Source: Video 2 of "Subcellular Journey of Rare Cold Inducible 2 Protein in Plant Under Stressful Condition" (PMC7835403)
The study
The authors review RCI2 proteins, very small hydrophobic proteins with two predicted transmembrane domains, whose expression in many plants rises under salt, cold or drought. Some members also carry a hydrophilic C-terminal tail. The review covers their expression, their place in the cell and their possible functions, and adds films of several RCI2 members from the oilseed crop camelina (Camelina sativa).

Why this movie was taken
It is one of six films of camelina RCI2 proteins expressed transiently in tobacco leaf. Green shows the RCI2 protein fused to a fluorescent protein (GFP or YFP; which one is not stated for this film). Going by the order in which the text lists the proteins, this is probably CsRCI2B, but no caption or label confirms it. There is one panel and one colour, 30 frames of 512 by 512 pixels. No stress treatment is mentioned. Frame interval and scale are not given.

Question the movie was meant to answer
Where in the leaf cells is the fluorescent RCI2 protein found, and does its distribution change over time?

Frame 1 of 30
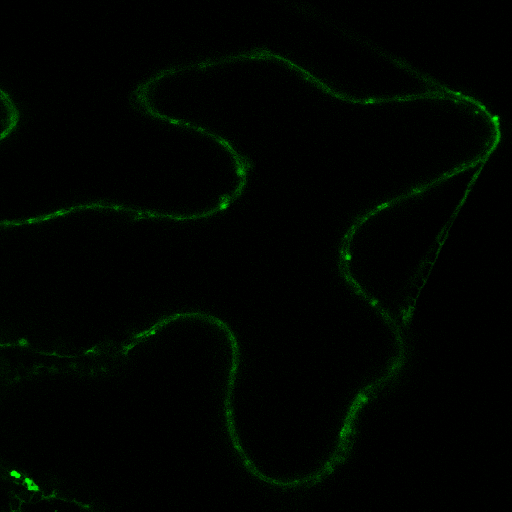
These are lobed epidermal pavement cells of a tobacco leaf, transiently making a camelina RCI2 protein (probably CsRCI2B) fused to a fluorescent protein. In such cells a large central vacuole normally presses the cytoplasm into a thin layer against the plasma membrane and wall, and myosin motors running on actin stream ER, Golgi and vesicles through that layer. RCI2 is little more than two membrane-spanning helices, so it should be inserted at the ER and stay in membranes, either held there or passed through the Golgi to the cell surface. The film asks where it settles and whether it moves.

At this moment the fusion lies almost entirely at the cell edge, tracing the lobes, while the vacuole-filled interior is dark. That fits plasma membrane, but the outline is uneven: it thickens, splits into short strands and carries bright dots, so cortical ER and small bodies such as Golgi or endosomes probably contribute. Where the section grazes the cell surface, fine threads and a faint mesh resemble cortical ER. A few much brighter clumps beside such a mesh in one corner could be compartments loaded with protein, or aggregates from overexpression. Without a membrane or ER marker, one still frame cannot separate these pools; movement may help.

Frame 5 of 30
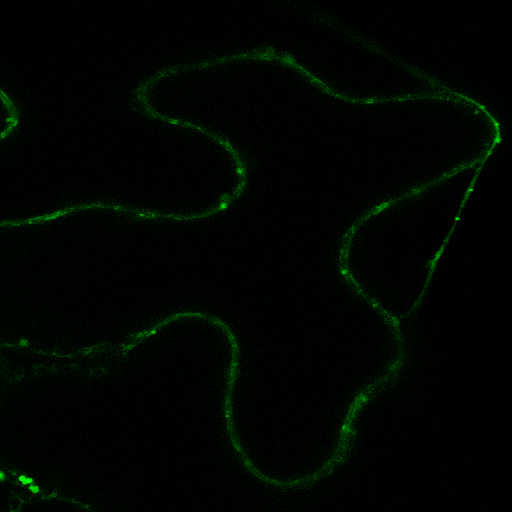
The cytoplasm is streaming, carrying part of the RCI2 fusion with it, while the pool along the lobed cell edge keeps its outline. The clearest case is the straight strand across the mouth of a lobe. It lies outside the large lobed cell, so it belongs to the neighbour whose own lobe fits into the bay there; that neighbour must make the fusion too. The strand starts as fine threads with a loose mesh, draws together into one denser strand, then carries a swelling near its lower end that shrinks again. Two bright dots appear at its upper end, beside the tip of the adjoining lobe, and two lie farther down it in the current frame; they may be the same pair or a different one, since the sampling is too coarse to tell.

I would now read this as a transvacuolar strand rather than grazed cortex: a thread of cytoplasm through the vacuole, probably holding ER and actin bundles that myosin-driven cargo follows. Plasma membrane alone cannot explain signal there, so some fusion is in internal membranes. The dots could be Golgi or endosomes.

Several dots at the edge barely move, so motility differs between bodies. The very bright clumps are chains of rounded bodies that slide together along their own thread, with another following behind, so they are carried too.

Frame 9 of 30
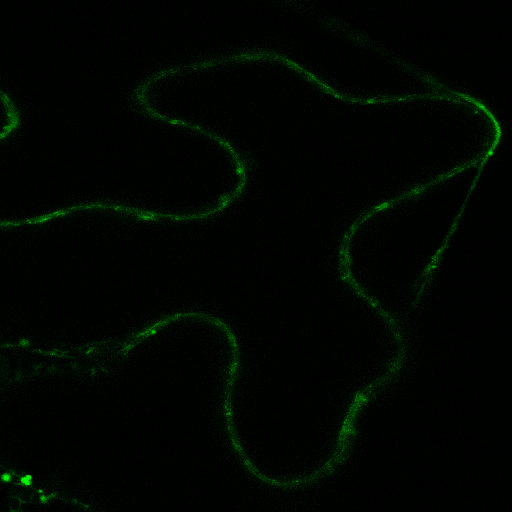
Two populations of RCI2 fusion are now easier to tell apart: a lasting pool at the cell edge and mobile membrane bodies passing over it. On the upper lobe, the lumpy swelling shifts along the edge and disperses, and two bright bodies then appear nearby. One is gone a frame later, while the other holds its place for two frames before it too vanishes, leaving a thin, smooth, labelled line. That residue fits plasma membrane, though a thin layer of cortical ER could look the same. Pausing like this is usual: in Nicotiana benthamiana leaf epidermis, organelles spend only a few per cent of their time in straight runs and more than half of it wiggling (PMC13680970).

The pair of dots on the strand is gone a frame later, so my earlier suggestion of directed travel was weak. A later dot near its top may have moved out toward the lobe tip. The strand's lower end now splays and fades, probably because it has remodelled or left focus. Among the bright clumps, one group slips off the central cluster and slides away along the thread, shrinking as it goes, while another body closes in from behind; separate compartments on a shared track explain this better than one aggregate. Several edge patches stay put, perhaps tethered.

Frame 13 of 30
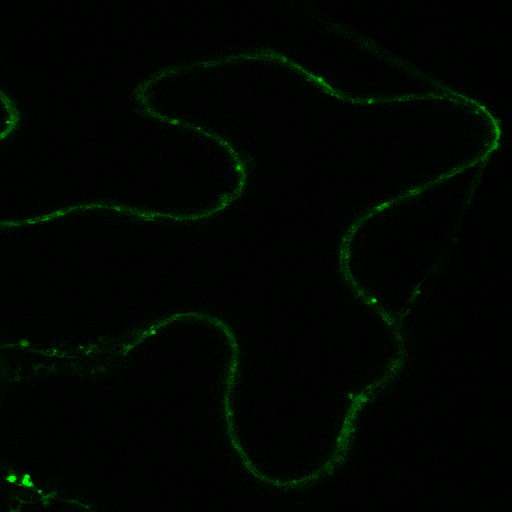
The cytoplasmic strand across the lobe mouth is thinning while the edge pool of RCI2 fusion keeps its place. The strand is a continuous labelled thread at first and ends as a barely visible line, while a forked segment at its lower end shifts steadily toward the lobe neck, ending close to the edge there. Probably ER and cargo are draining as the actin-lined strand remodels, although drift out of the focal plane would also dim it.

Directed transport now has better support. A small body on the upper strand appears progressively closer to the lobe tip over three frames, then almost stops at the edge, as myosin-driven Golgi or endosomes commonly do. It could still be separate bodies. Another bright body appears at the edge near the lobe neck and stays there, probably docked or tethered.

The trailing bright body draws closer to the central cluster before pausing, while the group that slid ahead fades into the thread and leaves one small dot that stays put. These bodies therefore move independently on the same track.

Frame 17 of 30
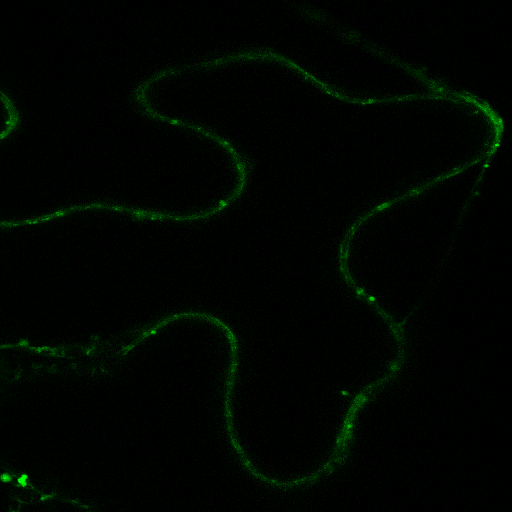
The neighbour's cytoplasm keeps streaming round the outside of the lobe tip, and the strand I described as draining is still a working route. Its lower fork disappears within a frame and its lower half stays faint, yet signal in its upper half rises and falls, and two bodies lie there now. A small loop beside a bright dot on the strand lasts one frame; another at the tip opens into a ragged fringe a frame later. Remodelling ER tubules are a likely cause, though ring-shaped organelles would fit.

The layer outside the tip becomes broader as RCI2-labelled material appears along the second arm leading into it, while a thin line and a small dot just inside the tip stay still; those probably belong to the lobed cell itself. A body on the arm is seen nearer the tip after one frame, then a diffuse patch lies near the junction, so delivery is plausible but unproven.

Inside the lobed cell, one body slowly separates from the edge of the lower lobe, so internal labelled membrane is present on both sides of the wall. The bright dot near the neck stays put and gains a neighbour. Much of the edge keeps its outline, again favouring a lasting plasma-membrane or cortical-ER pool.

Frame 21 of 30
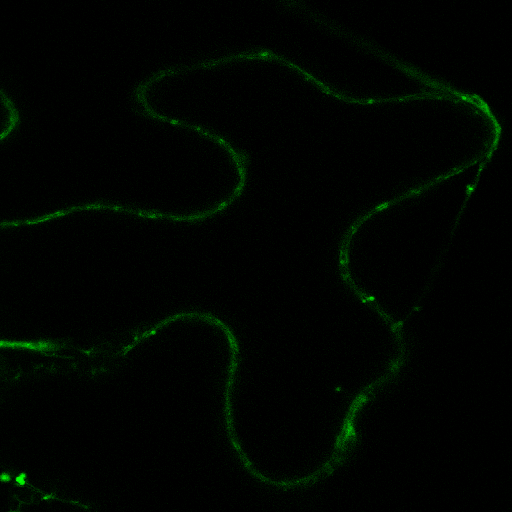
The neighbour's cytoplasm is still ferrying RCI2-labelled membrane round the lobe tip, which looks like a through-route rather than an endpoint. The two bodies on the upper strand are gone a frame later, as bright dots appear at the tip. One dot is then seen at the mouth of the second arm, shifts slightly and almost stops. That would fit a Golgi body or endosome running on actin and then pausing, though identity across the first step is unproven. A fresh bright body has since appeared on the upper strand, and a fainter one just above the neck.

On the far side of the lobed cell, a beaded thread beside the cortical mesh becomes a thick, smooth band whose front advances along the edge over successive frames. This is too broad for single vesicles; probably a stream of bundled ER and cytoplasm is moving in, or a strand is entering focus.

Near the lobe neck, the fixed dot stays while its neighbour seems to creep away along the edge and another body takes its place. The edge pool keeps its outline.

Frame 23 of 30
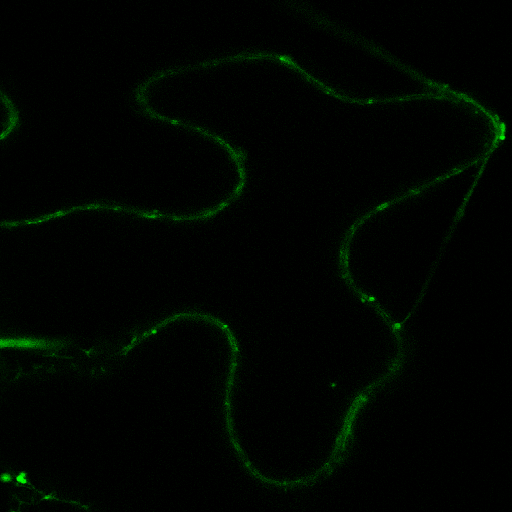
The cytoplasm is still moving RCI2-labelled membrane round the lobe tip, but cargo now gathers at the apex instead of passing straight through. The layered material on the tip's shoulder thins after one frame as a bright dot appears at the apex, which then holds a brighter elongated cluster. Golgi bodies or endosomes probably bunch where strand and edge meet, though slight refocusing could exaggerate the brightening.

The strand may be what feeds this cluster. Its bright upper body is gone when the apical dot appears, and the faint body just above the neck is followed by a faint one past mid-strand and then by the larger cluster. Both would then be heading tipward, although the bright body could instead have dimmed and moved back. The strand then regains a continuous thread down to the neck, where a diffuse patch becomes a compact dot. ER and cytoplasm probably refill the route.

Along the upper lobe, a body barely moves, then jumps ahead, the stop-and-go pattern again. The bulge on the lower lobe spreads into parallel streaks, while the detached body drifts farther inward. The broad band on the far side has stopped advancing; its front blurs but the rest stays bright, so the stream has not drained. The edge pool persists.

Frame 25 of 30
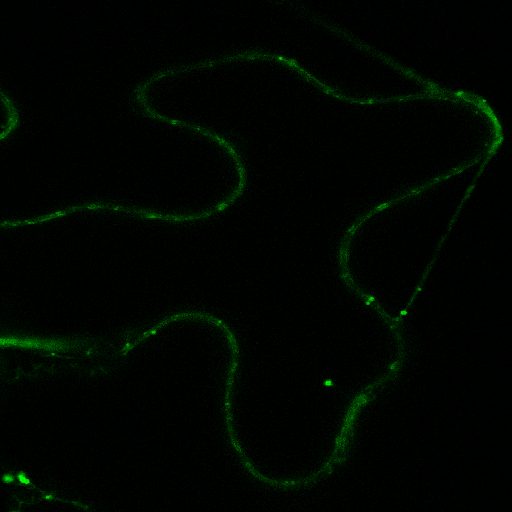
The cytoplasm is now moving RCI2-labelled bodies along one route: from the lobe neck onto the strand, and from the apex toward the second arm. The compact dot at the neck resolves into a bright body with a smaller one just ahead, and both then sit on the strand, the smaller farther along, while the neck is left without a bright dot. That is the best evidence yet of departure along the strand, probably Golgi or endosomes pulled by myosin on actin.

The apical cluster disperses as a bright dot appears on the shoulder and then at the mouth of the second arm, so the gathering I described was a brief pause. The thickened shoulder and continuous strand suggest ER and cytoplasm flow with this cargo.

The detached body in the lower lobe drifts slightly inward and brightens sharply, probably by rising into focus. The paired dots near the neck only rearrange, as if tethered, and the edge pool persists.

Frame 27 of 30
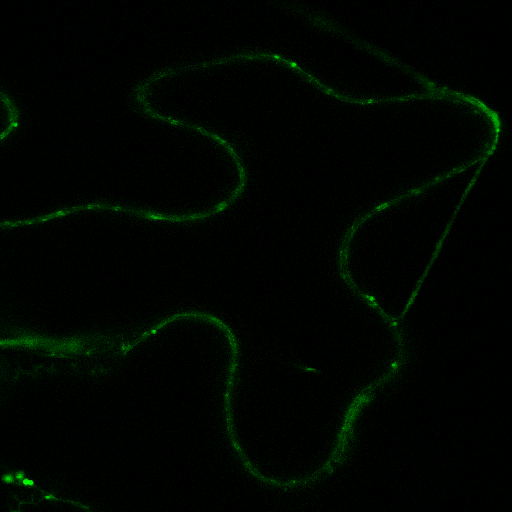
The neighbour's cytoplasmic strand is carrying cargo directly from lobe neck to lobe tip. The two bodies that left the neck reappear well up the strand one frame later, in the same order and similarly spaced, each having covered more than half the strand's length. Two small dots then sit at the tip as the strand empties to a smooth thread. The last step is shorter, suggesting slowing on arrival. This strengthens the case for myosin-driven Golgi or endosomes on actin; the remaining thread is probably ER. A new dot has appeared at the neck.

The detached body in the lobed cell's lower lobe speeds up inward and stretches, with faint tails. It probably rides a thin strand through the vacuole rather than floating free, though motion during the scan could also draw it out.

The far-side band spreads farther along the edge, so its earlier halt was only a pause, but it becomes broad and hazy and dims behind, which suggests that part of it is leaving the focal plane. One very bright clump splits along its thread, favouring clustered bodies over one solid aggregate. The edge pool persists.

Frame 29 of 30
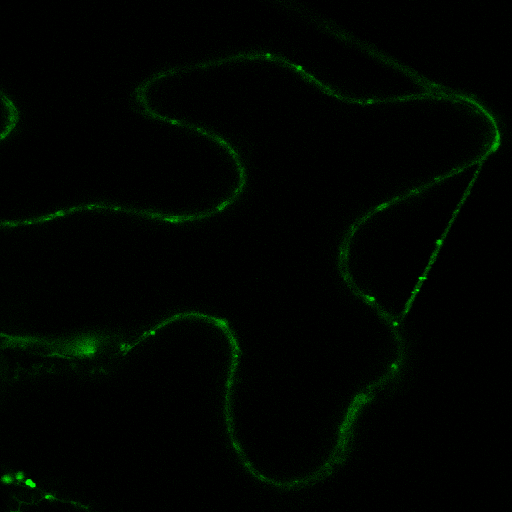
The cytoplasmic strand is loading again: it is only faintly beaded after one frame, then holds three bright bodies in its lower half, the foremost about midway. The dot at the neck stays put throughout, so the new cargo probably came from elsewhere or rose into focus. The tip's layered shoulder thins while a patch brightens near the strand's junction, consistent with ER and cytoplasm being redistributed.

On the upper lobe, two neighbouring bodies part in opposite directions, one moving first. Differently oriented actin tracks could explain this, as could bodies in the two cells sharing that wall.

The far-side stream has nearly stopped advancing, and signal gathers where a small patch had stood at the edge since the start, as the hazy band behind dims. That suggests a pile-up at a fixed site, perhaps where the cortical network is anchored, though focus may contribute. The detached body moves farther inward, fades and vanishes, probably leaving the focal plane. The bright clumps barely move, and the edge pool of RCI2 fusion persists.

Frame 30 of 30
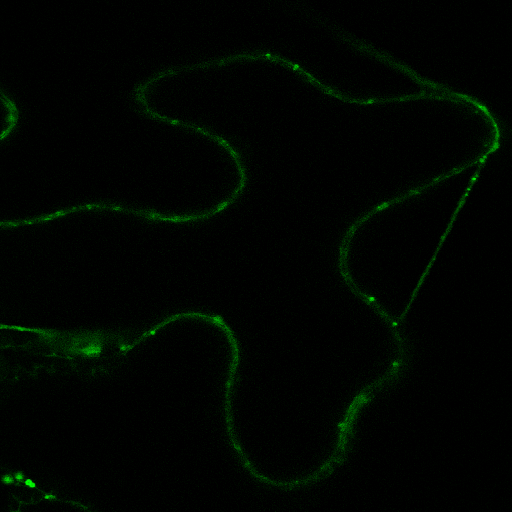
The cytoplasmic strand is delivering another load to the lobe tip: its lower half empties to a smooth thread while three bodies now lie near the upper end, probably the same three seen below. Each would have covered about half the strand in one frame, much like the earlier pair. The leading gap has narrowed while the trailing gap is about the same, as if the leader slowed on arrival. This second run towards the tip favours myosin-driven Golgi or endosomes on a polarised actin bundle. The neck dot again stays put, so it is probably docked.

On the far side, the hazy band gives way to a sharp filament lying farther into the lobed cell and leading into a diffuse region, and the dense front edges slightly onward. The cytoplasm has probably drawn into a narrower strand lifted off the edge, though a focus shift could contribute.

The RCI2 fusion therefore keeps an edge pool of steady outline and brightness, fitting plasma membrane, but its fine beading has slowly been replaced since the start. Cortical ER or thin cytoplasm must therefore share the edge. Internal membranes redistribute by streaming. Without markers, the bodies' identity and any exchange with the edge remain unproven.

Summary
The tobacco epidermal cells hold the RCI2 fusion in two pools: a lasting one along the lobed cell edge and a mobile one in internal membranes. From frame 1 to 30 the edge keeps its outline and, within about a tenth, its brightness, fitting plasma membrane. Its fine beading is gradually replaced, so cortical ER or thin cytoplasm contributes. Cytoplasmic streaming continually rearranges the rest, probably ER plus Golgi or endosomes moved by myosin on actin.

The clearest route is the strand across a lobe mouth. It lies in the neighbour of the large lobed cell and continues round the outside of that cell's lobe tip into a second arm. It is threaded and meshed at frame 1, is barely visible by frame 13, and carries a continuous thread again by frames 23–27. Bodies leave the neck around frame 25 and reach the tip by frame 27; three more lie near the tip end at frame 30. On the far side, a broad band advances by frame 21, pauses near frame 23, spreads as a haze by 27, piles up at a fixed edge patch from 28 and is joined by a sharp filament at 30, partly perhaps through focus. A body detached from the lower lobe moves inward and disappears by frame 29. Real durations are unknown because no frame interval is given.

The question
The movie answers the question partly. The RCI2 fusion lies mainly at the cell edge, with smaller amounts in strands, mesh and discrete bodies; frames 1, 13 and 30 show this. Its overall distribution stays the same, while the internal pool moves locally, best seen in frames 23–27 and 29–30 on the strand and 17–30 on the far side.

The edge is probably plasma membrane of both adjoining cells, because it resolves into two parallel lines in places and both cells contain labelled internal bodies. Thin cortical ER is not separated from it, and the bodies carry no identity marker. A steady edge signal does not exclude exchange of molecules. Overexpression may add internal signal, and the protein's identity as CsRCI2B is unconfirmed.

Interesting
1. Some edge patches keep their position throughout (along the upper lobe and the bay beside the strand, frames 1–30) while others travel. The clearest is a pair of short bars facing each other along the two lines of the edge. Matched signal on both sides of a wall would suit plasmodesmata, or ER–plasma membrane contact sites around them; tethered organelles are less likely to pair up. Their immobility is clear; their identity is a guess. Aniline blue staining of callose, and co-expression of PDLP or VAP27 markers, would test this.

2. The strand delivers successive groups towards the lobe tip (frames 25–27 and 29–30), with steps of about half its length or more per frame in both runs, suggesting a polarised actin bundle. I am moderately confident of direction, since coarse sampling could confuse bodies, and some positions (frames 4–5 and 21–22) could also be read as backward steps. Faster imaging with kymographs, Golgi and endosome markers, lifeact, and latrunculin B would test it.

3. The very bright clumps are chains of rounded bodies that come together, split and slide along a thread (frames 1–9 and 24–27). This favours clustered compartments over one solid aggregate, perhaps vacuole-bound or expression-induced; what they are remains a low-confidence guess. Lower expression, ER, late-endosome and autophagosome markers, and checks for autofluorescence would help distinguish these.

